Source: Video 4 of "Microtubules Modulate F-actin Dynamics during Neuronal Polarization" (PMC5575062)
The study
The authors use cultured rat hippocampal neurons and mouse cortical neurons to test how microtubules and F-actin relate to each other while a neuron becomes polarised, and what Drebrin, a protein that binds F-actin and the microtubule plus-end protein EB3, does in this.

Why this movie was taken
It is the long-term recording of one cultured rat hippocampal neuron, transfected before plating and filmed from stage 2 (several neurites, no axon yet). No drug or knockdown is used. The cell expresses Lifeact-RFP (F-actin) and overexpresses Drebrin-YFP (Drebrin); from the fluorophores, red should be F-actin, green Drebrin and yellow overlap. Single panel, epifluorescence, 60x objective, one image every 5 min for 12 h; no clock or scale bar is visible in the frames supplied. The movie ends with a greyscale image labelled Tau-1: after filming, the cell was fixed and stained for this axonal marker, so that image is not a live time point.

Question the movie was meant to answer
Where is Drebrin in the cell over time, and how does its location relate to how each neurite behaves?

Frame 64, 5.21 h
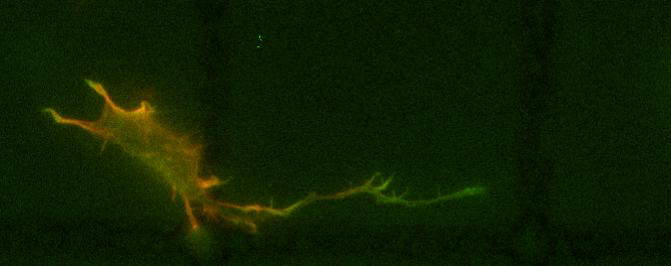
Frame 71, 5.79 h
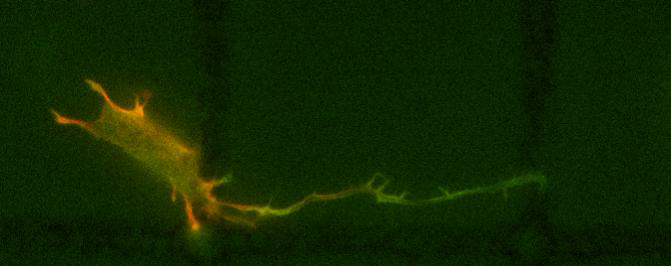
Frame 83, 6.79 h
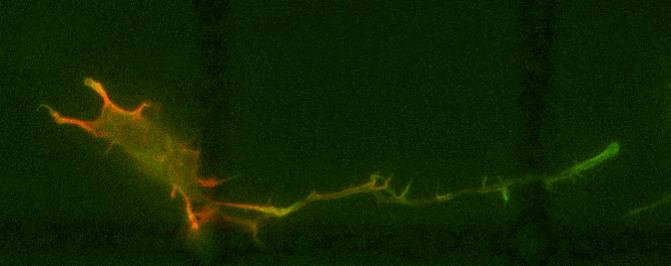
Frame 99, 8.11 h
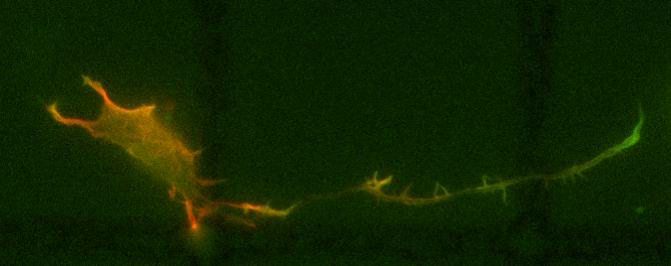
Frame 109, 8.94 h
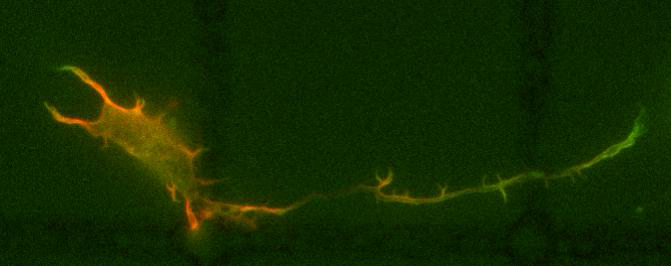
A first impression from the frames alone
The axon twice advances from the flank of its growth cone and leaves the old front behind as a filopodial spur. Seen: at 4.39-4.80 h the shaft continues at an angle from a bent cone, and the old front remains as an upward fork for hours. At 10.68-10.76 h a process leaves from the side of the stalled cone while the old front persists as a side protrusion. Both sites are bright for Tau-1. The notes describe each event separately. The shared pattern suggests a mode of advance in which a stalled cone is bypassed rather than restarted, so that each bypass leaves a kink and a candidate branch point. Microtubule rerouting is inference, because microtubules are unlabelled.

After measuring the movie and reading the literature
Stalled axon tip bypassed once, not twice
In one filmed nerve cell, only one of two reported events is a stalled axon tip being bypassed from its side; the other is a tip that turned while still moving, so a shared way of advancing is not supported.

The first reader proposed that this axon twice advances from the flank of a stalled growth cone and leaves the old front as a spur. Counted frame by frame, that holds for 1 of the 2 events, and 1 of 3 stalls in the axon restarted from the flank. This is one cell, microtubules are unlabelled and the other two movies opened last five minutes, so cause, frequency and branching are untestable here.

At the first site (frames 51-58) the cone was not stalled. It advanced about 8 pixels per frame before the turn and 10 during and after it, roughly 0.8-1 um per five minutes. It fanned out, became two-lobed, and the lower front lobe went on while upper filopodia stayed behind. This is steering of a moving cone. A spur does remain to frame 145, but it collapses and flares again.

The second site fits the description. The cone sat near x = 645 from frame 98. A fan is visible on its right flank at 130, and at 131 a process runs out of the field beside the old tip. The flank signal rose from 9.0 +/- 1.2 to 19.1 at frame 131; at frame 130 it was still within noise. A bent tip is excluded at this sampling. A foreign neurite is unlikely but not excluded.

I first thought that an actin wave triggered this restart. The check went partly against that. In the Drebrin channel a forward-moving patch at frames 127-130 is the strongest track of the stall and beats time-shuffled frames (P about 0.03, window chosen afterwards). In the F-actin channel it is absent (P about 0.84). A supposed similar arrival near frame 115 is at chance level. Tip shortening and cone brightening both occurred several times without a flank restart. A Drebrin patch as trigger therefore stays a weak possibility, and the published actin-wave behaviour is only a loose match.

'Bypassed rather than restarted' also fails within the movie: two stalls, up to frame 46 and at frames 81-92, restarted from the tip. Tau-1 does not mark bypass sites, as two other filopodial patches are as bright.

The paper uses this movie only for Drebrin location. Fig. 3c-d shows the kink and the end state without comment, and Supplementary Fig. 2 concerns treadmilling. Cones that split and processes that persist beside a growing one are known. What remains is a single flank restart, a new case of a known kind.

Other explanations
(a) Shared mode, stalled cones bypassed rather than restarted (first reader): about 5%. For: both sites keep a kink and a lateral spur. Against: 1 of 2 events had no stall; 2 of 3 stalls restarted from the tip. With 3 stalls no rate can be set.
(b) Foreign neurite arriving from the right in event 2: about 8%. For: foreign processes enter the field near frames 74-85; the new process reaches the edge within one 5-min interval; the fan at 130 is within noise in the flank ROI. Against: at 130 the profile falls from the cone outward and does not meet the edge; the process stays continuous with this shaft, also in Tau-1.
(c) Tip simply bent: near the truth for event 1 (a wide front turned); excluded for event 2 at this sampling.
(d) Early collateral at a paused cone: for event 2 not separable from flank restart; filming ended about 1.2 h later.
(e) Substrate grid: dark line at x about 547, events at about 380 and 650; no direct match, unlabelled substrate differences not excluded.
(f) Drebrin overexpression or light damage: not excluded; no long control movie.

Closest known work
Nearest opened for event 2: PMC3549987, zebrafish motor axons, first branch by growth cone bifurcation, later ones from stabilised shaft protrusions. Same: a cone gives a second process while the first persists. Differs: in vivo, both daughters kept; here one grows and the other remains a spur.
PMC2278142 (opened): growth cones that split, and shaft branches lasting up to hours, in a zebrafish laminin mutant. Same: splitting, persistent side processes. Differs: in vivo.
PMC5741660 (opened): hippocampal growth cone retracts to meet an actin wave, merges, advances; waves 2.2 um/min. Resembles frames 127-131 in sequence, but here the travelling patch is detected in Drebrin and not in Lifeact, and at about 0.4 um/min, so the match is weak.
PMC4805541 (opened): actin waves widen the shaft; no flank restart in the passages read.
PMC12457675 (opened): actin waves on ridges; no flank restart in the passages read.
Not available: PMC2845293 and PMC4063290. Szebenyi et al. 1998, branches where cones had paused, is a lead from memory and was not found.
Left as new: no more than the detailed sequence of one flank restart in a cultured hippocampal axon.

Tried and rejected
Withdrawn after checking: 'actin and Drebrin patch' (not in red); the frames 113-118 sequence as a second arrival (score at chance); tip shortening as a sign of arrival (common during the stall). Automatic tip tracking by segmentation broke up in dim frames and was replaced by a front on a fixed path. The first Tau-1 profile had a failed background and no registration; redone after a 9-px shift. No clear arriving patch was seen before event 1; this was not put to the shuffle test.

